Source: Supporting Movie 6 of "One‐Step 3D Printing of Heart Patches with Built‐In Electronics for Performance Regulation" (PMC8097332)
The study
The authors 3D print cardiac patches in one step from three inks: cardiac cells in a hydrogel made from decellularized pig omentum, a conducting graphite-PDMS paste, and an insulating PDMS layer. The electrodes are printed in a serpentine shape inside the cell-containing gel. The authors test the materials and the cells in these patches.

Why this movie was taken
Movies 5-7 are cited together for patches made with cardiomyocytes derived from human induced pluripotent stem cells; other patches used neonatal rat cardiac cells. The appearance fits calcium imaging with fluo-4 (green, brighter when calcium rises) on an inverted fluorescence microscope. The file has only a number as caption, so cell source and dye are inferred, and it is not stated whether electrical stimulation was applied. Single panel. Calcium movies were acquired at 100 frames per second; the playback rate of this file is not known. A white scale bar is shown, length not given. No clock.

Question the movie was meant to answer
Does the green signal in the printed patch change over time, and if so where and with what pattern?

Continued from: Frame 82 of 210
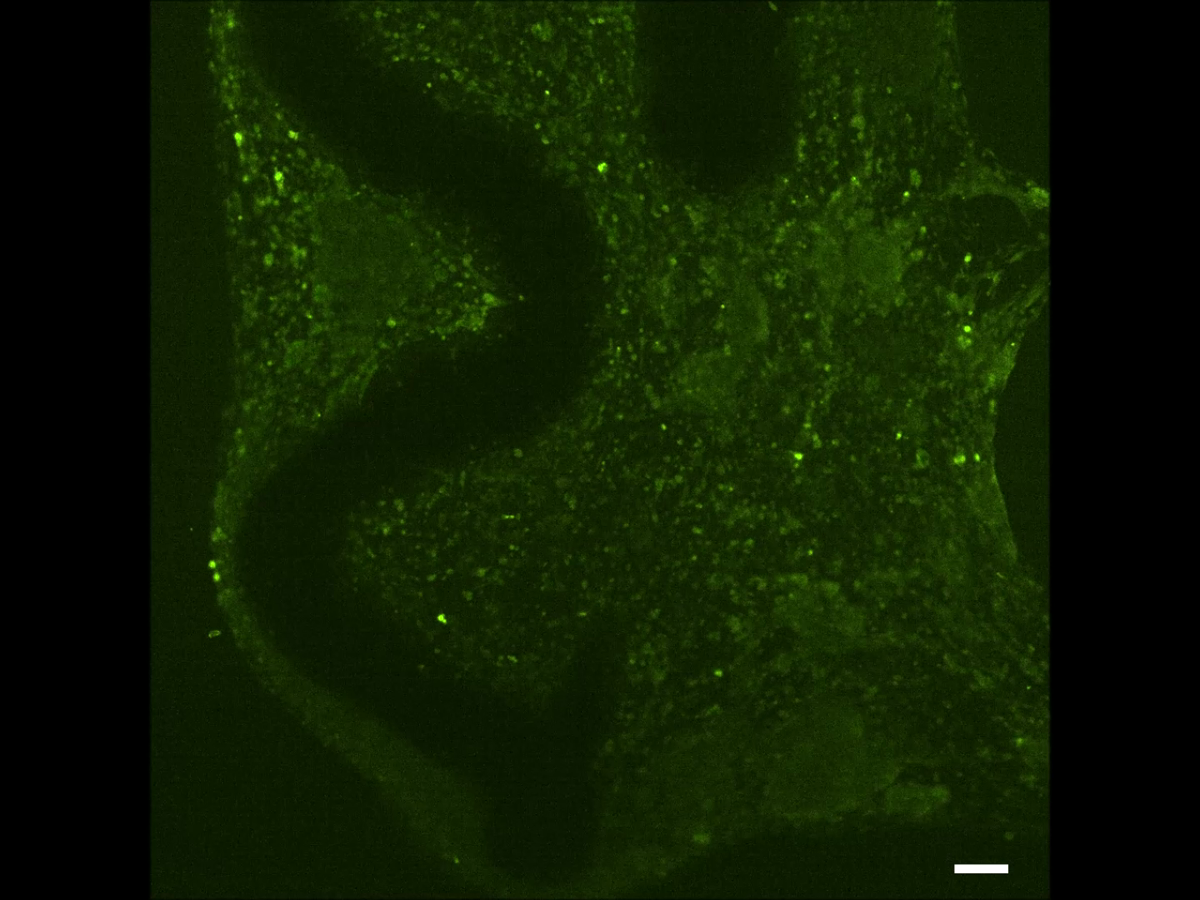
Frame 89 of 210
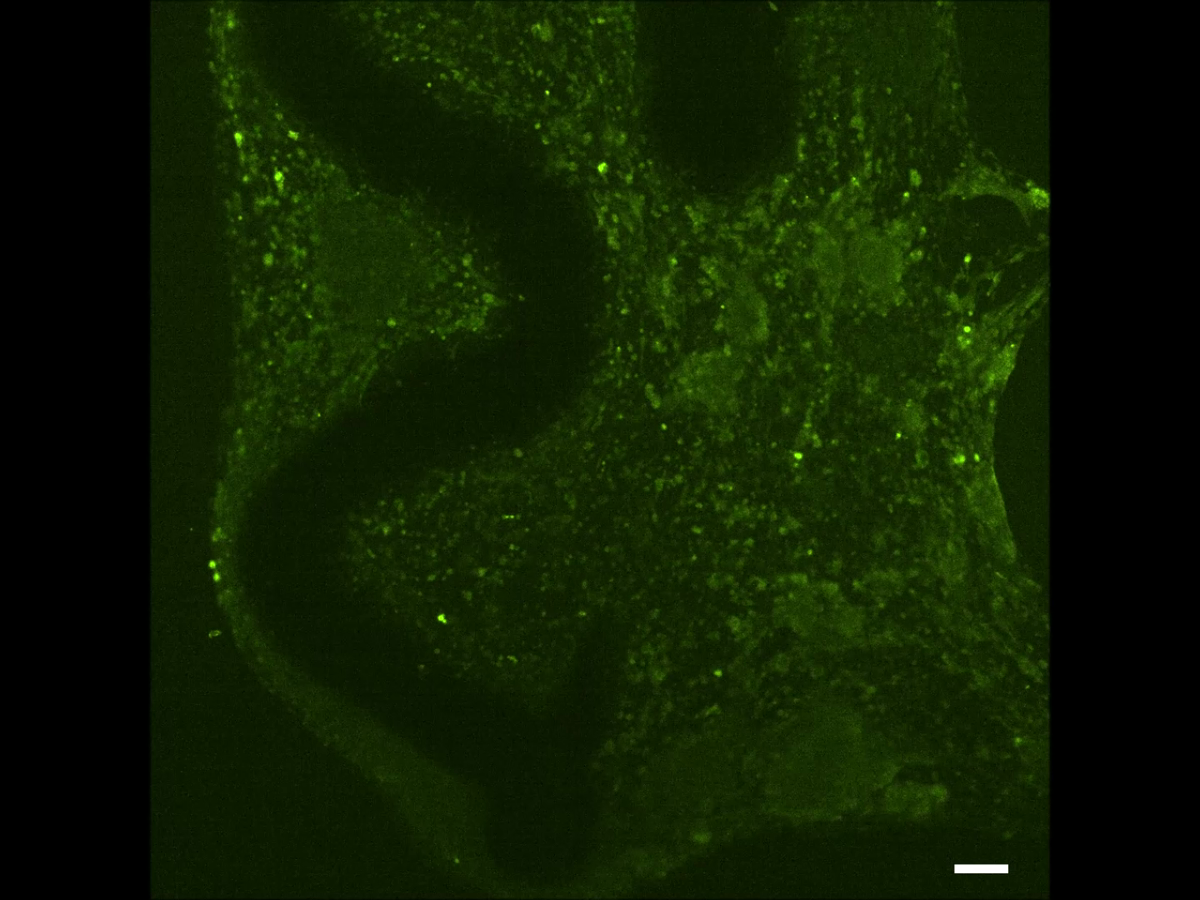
The tissue between the electrode and the free edge is now close to a shared calcium peak, the most synchronous state so far. The central patches go on filling over these frames, and the free edge rises quickly from a faint start to strong signal. Cells beside the serpentine bend, which began about two frames after the patches, fill with them, and the tissue in the gap above follows near frame 85. At the last beat the gap led the bend, so excitation from the centre has probably reached this strip first this time. Lower clusters also gain signal. Their overlap need not mean one pacemaker, because groups with different rhythms will sometimes coincide, and the centre still had a head start over the edge.

A small cluster just inside the edge lights up a few frames after the edge begins, which fits local inward spread through gap junctions. The darker area between the upper cluster and the edge stays quiet, perhaps because it holds few excitable cells, and such a gap could explain why edge and centre are only loosely coupled. Beyond the serpentine, the enclosed patch and most of the pocket tip keep clearing calcium while one tip cell still fills, so the two sides of the electrode remain out of phase.

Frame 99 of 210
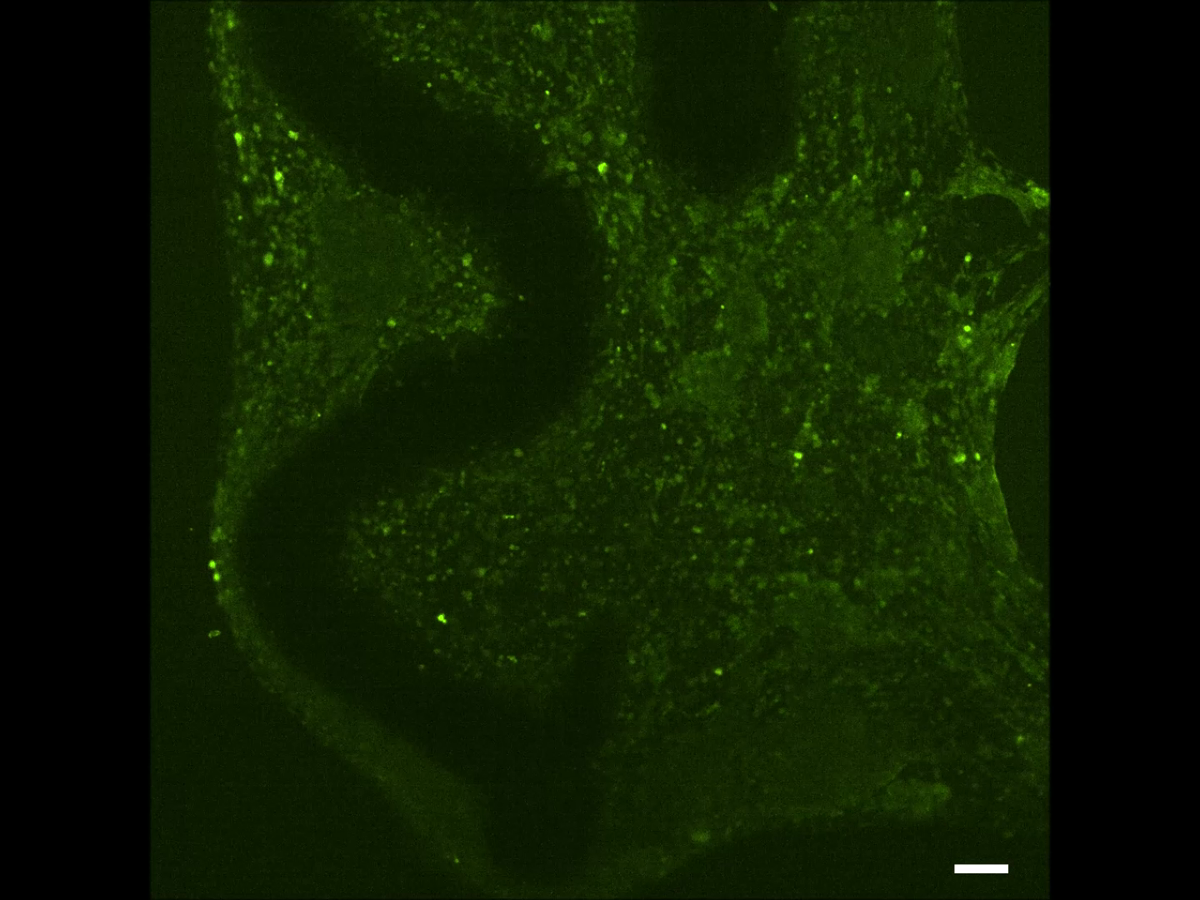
The shared peak is breaking up, and the groups relax roughly in the order they fired. The lower-margin sheet and the upper cluster, which started earliest, have lost about half their signal by the end, as SERCA and the sodium-calcium exchanger outpace release. The central patches and the free edge peak near frames 92 to 93 and keep about 60 percent of theirs. The small cluster just inside the edge fills until about frame 95 and is the least decayed, still lagging the edge.

The offsets are smaller than at the start: the upper cluster led the edge by about six frames but peaked only about two frames before it. The near-synchrony therefore looks like overlapping transients whose later-starting members rise faster, rather than one common beat, which supports loosely coupled groups. Cells beside the bend fade with the central patches, while those in the gap above them peak a few frames later, in line with their later start. Beyond the electrode, the enclosed patch continues its slow fall and has not fired again, suggesting a longer cycle there or a failure of this excitation to cross.

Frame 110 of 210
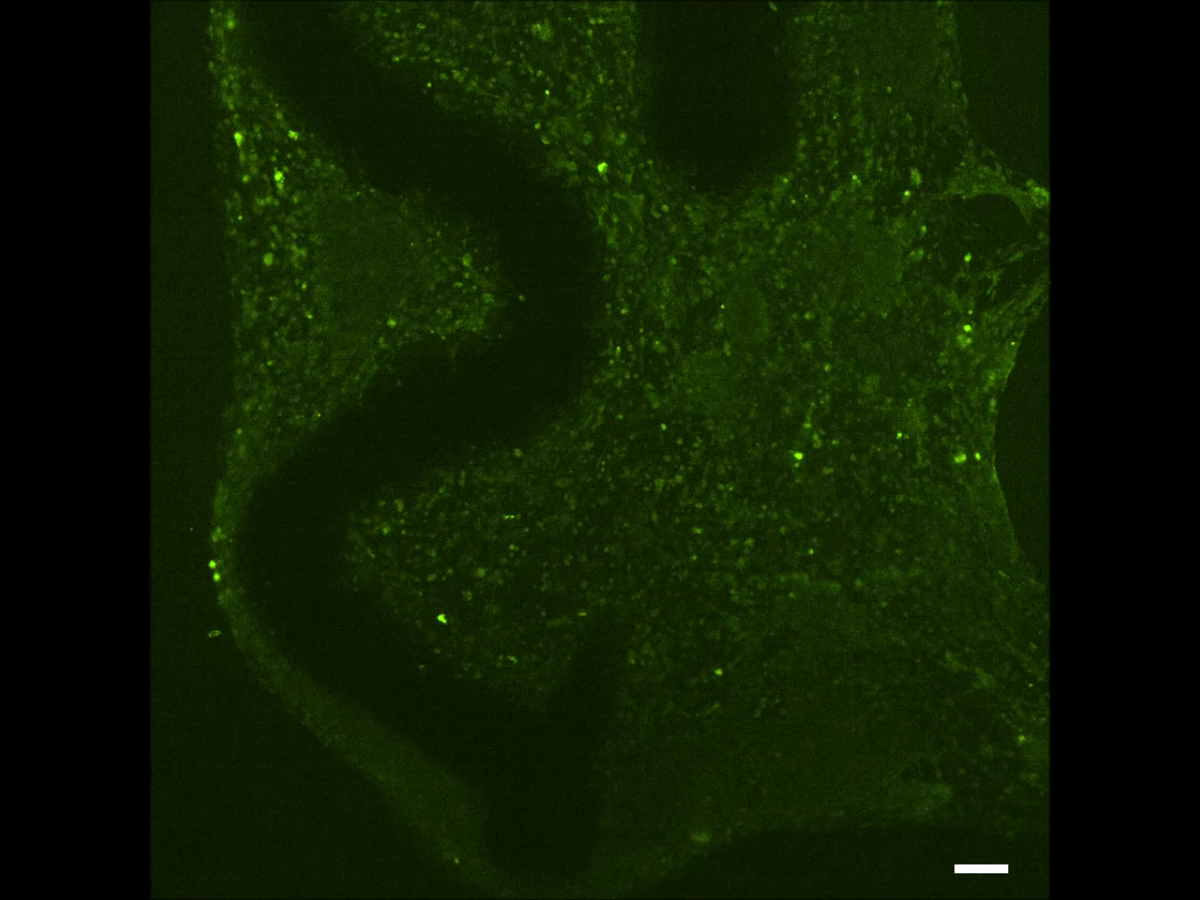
The tissue between the electrode and the free edge is entering a shared rest, as its cells pump calcium back into the sarcoplasmic reticulum and out across the membrane. The central patches, the upper cluster and the concave free edge now fall almost together, from roughly half of their peak to about a quarter, and the patches sink nearly into their surroundings. The small cluster just inside the edge and the cells in the gap beside the bend remain slightly higher, as expected from their later starts. Cells beside the bend dim with the patches, so their timing in this beat was delayed rather than separate.

The small strand below the free edge is the exception: it fired again near frame 99 and fills through these frames, yet the edge keeps relaxing, just as it did after the strand's beat near frame 52. The strand therefore beats faster than the edge and does not always drive it. Beyond the electrode, the enclosed patch remains low. Elsewhere this resembles the quiet phase at frame 33, when sarcoplasmic stores were probably refilling and membrane channels recovering. If the edge keeps its roughly 45-frame interval, it should fire again near frame 125; whether the centre fires with it will test their coupling.

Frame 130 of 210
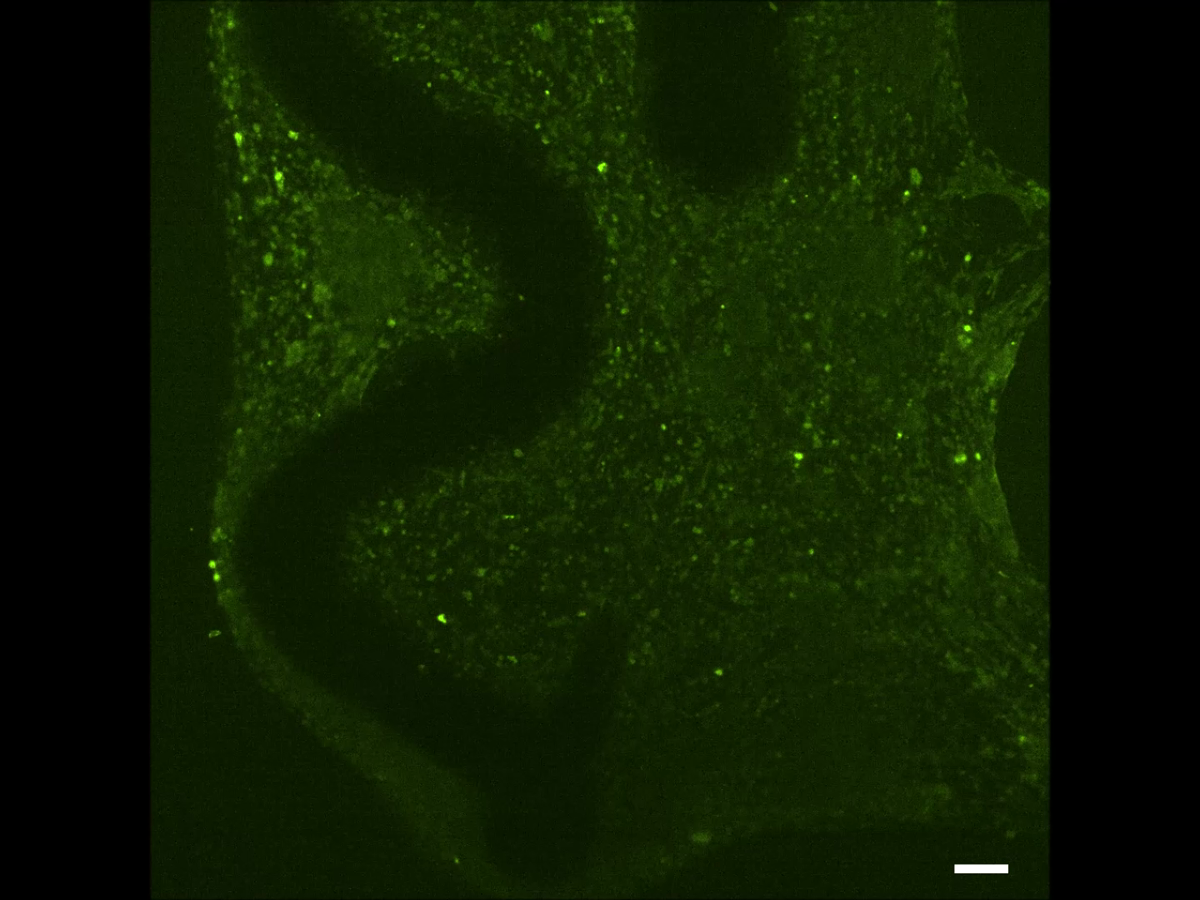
The pocket beyond the serpentine now fires its second calcium transient of the movie, after a rest shared with most of the patch. The enclosed patch starts near frame 126, and the elongated cells along the lower limb and nearby clusters follow within about one frame, the same order as in the last beat. This suggests a recurring trigger in or beneath the patch and gap-junction coupling within the pocket. Its tip, late last time, has not clearly joined.

Across the electrode, the small strand below the free edge fires near frame 122, and the edge's lower part and adjoining clusters rise near frame 128. The strand has now fired about every 23 frames (29, 52, 76, 99, 122), and the edge has risen 3 to 6 frames after the first, third and fifth of these but not the others. That pattern fits 2:1 conduction: a small, fast pacemaker group excites the edge only on alternate beats, when the edge has recovered. The pocket, with about 75 frames between beats, lagged the edge last time but now slightly precedes it, so a fixed detour around the electrode looks unlikely and a separate pacemaker more likely. The central patches stay low, so the edge and centre remain loosely coupled at best.

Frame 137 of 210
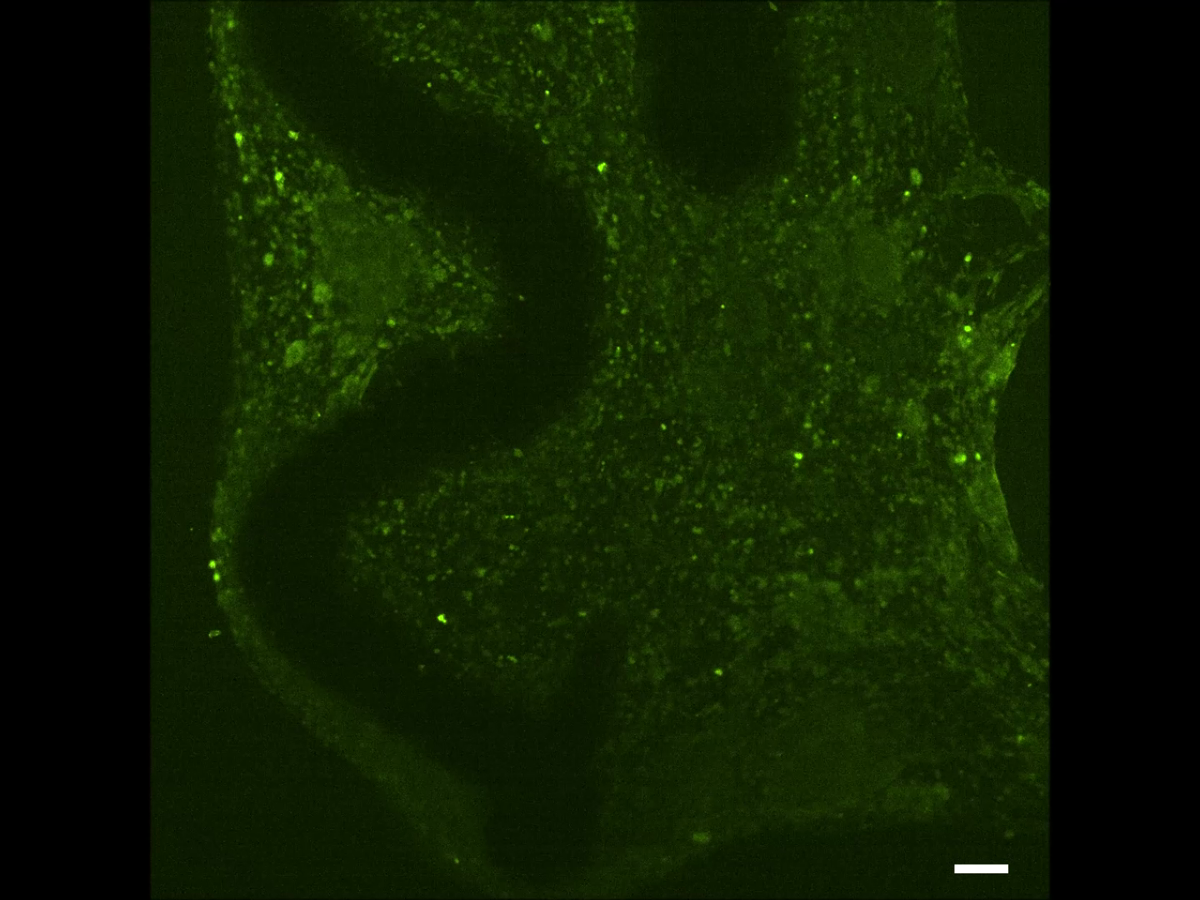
Calcium release now recruits much of the tissue between the electrode and the free edge, this time with the edge leading. The edge fills rapidly as clusters in the lower tissue brighten. The small cluster just inside it follows a few frames later, the same lag as in the previous beat, which supports local gap-junction spread inward from the edge.

The wide sheet near the lower margin and then the cluster below the upper electrode segment join toward the end. Both also began near frame 76, before the edge, but now start after it. At roughly 60 frames between beats, against nearly 50 for the edge, they probably follow a different rhythm, although slow conduction from the edge could have triggered them this time. The broad patches nearer the bend remain low; if the upper cluster drives them, they should fire within a few frames.

Beyond the serpentine, the enclosed patch and its neighbouring clusters keep filling, so both sides are active together. Their earlier offset makes this more likely chance overlap than coupling.

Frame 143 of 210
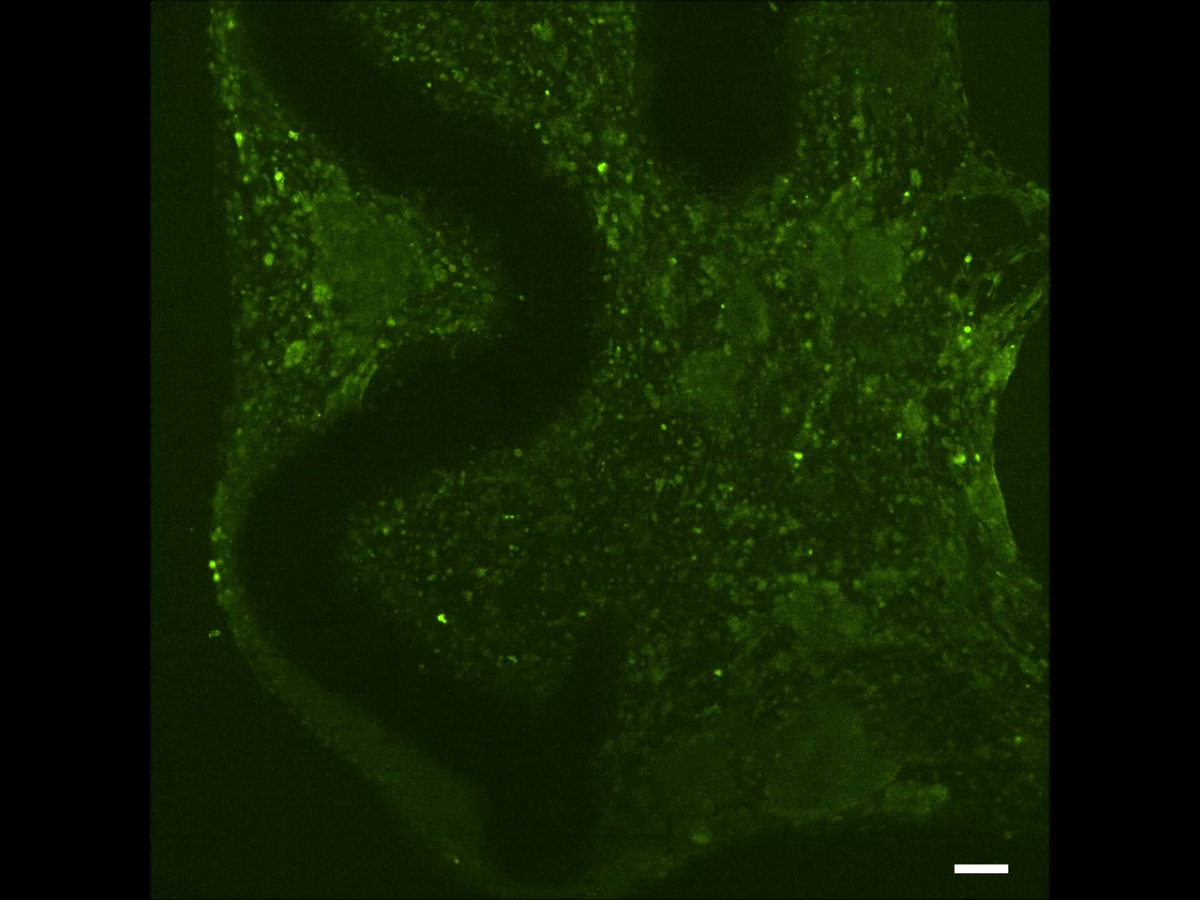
The central tissue now fires as predicted, with calcium release passing from the cluster below the upper electrode segment to the two broad patches nearer the serpentine bend. The cluster keeps filling first, the nearer patch emerges around frame 140, and the other follows about a frame later. This is the third cluster-then-patches sequence, after frames 8 and 82, so these groups are probably linked by gap junctions. In the strip beside the bend, the gap cells start near frame 138 and the cells at the bend near frame 139, slightly before the patches, so here the strip was probably set off by the gap cells rather than by the centre, unlike the last beat.

The patches fire roughly 60 frames after their last beat, shorter than the previous 75 or so. Excitation from the edge, which began about 10 frames earlier and has since reached the lower cluster, the lower-margin sheet and the upper cluster in turn, could have advanced them, but an irregular local pacemaker would also fit. The edge stays high and the sheet near the lower margin keeps gaining signal. Beyond the electrode, the enclosed patch also remains raised, so most groups now overlap despite different start times.

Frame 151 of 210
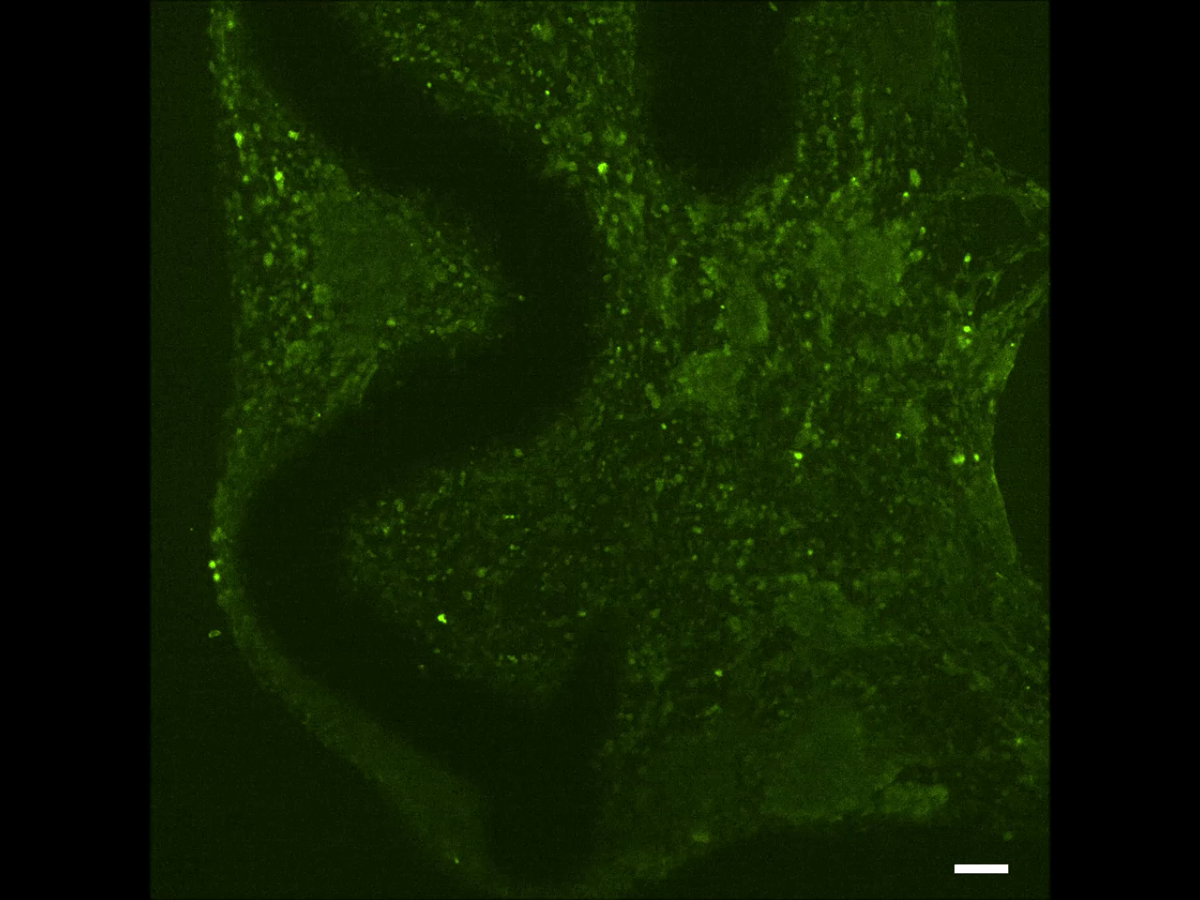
The tissue between the electrode and the free edge is again splitting into two phases, with the centre still taking up calcium while the edge removes it. The two broad patches near the serpentine bend keep filling until they stand out clearly, and many small cells beside the bend and below the upper electrode segment brighten too. Meanwhile the free edge fades steadily, as does the small cluster just inside it. The edge fired about 10 frames ahead of the patches and is now declining ahead of them, so the offset carries through the whole transient.

Faint signal also emerges in the darker area between the upper cluster and the edge, which I had described as quiet. It probably holds some excitable cells and may offer a weak, slow bridge, though this does not show that excitation crossed it.

Beyond the electrode, the enclosed patch slowly clears calcium. The sheet near the lower margin is nearly steady, probably close to its peak.

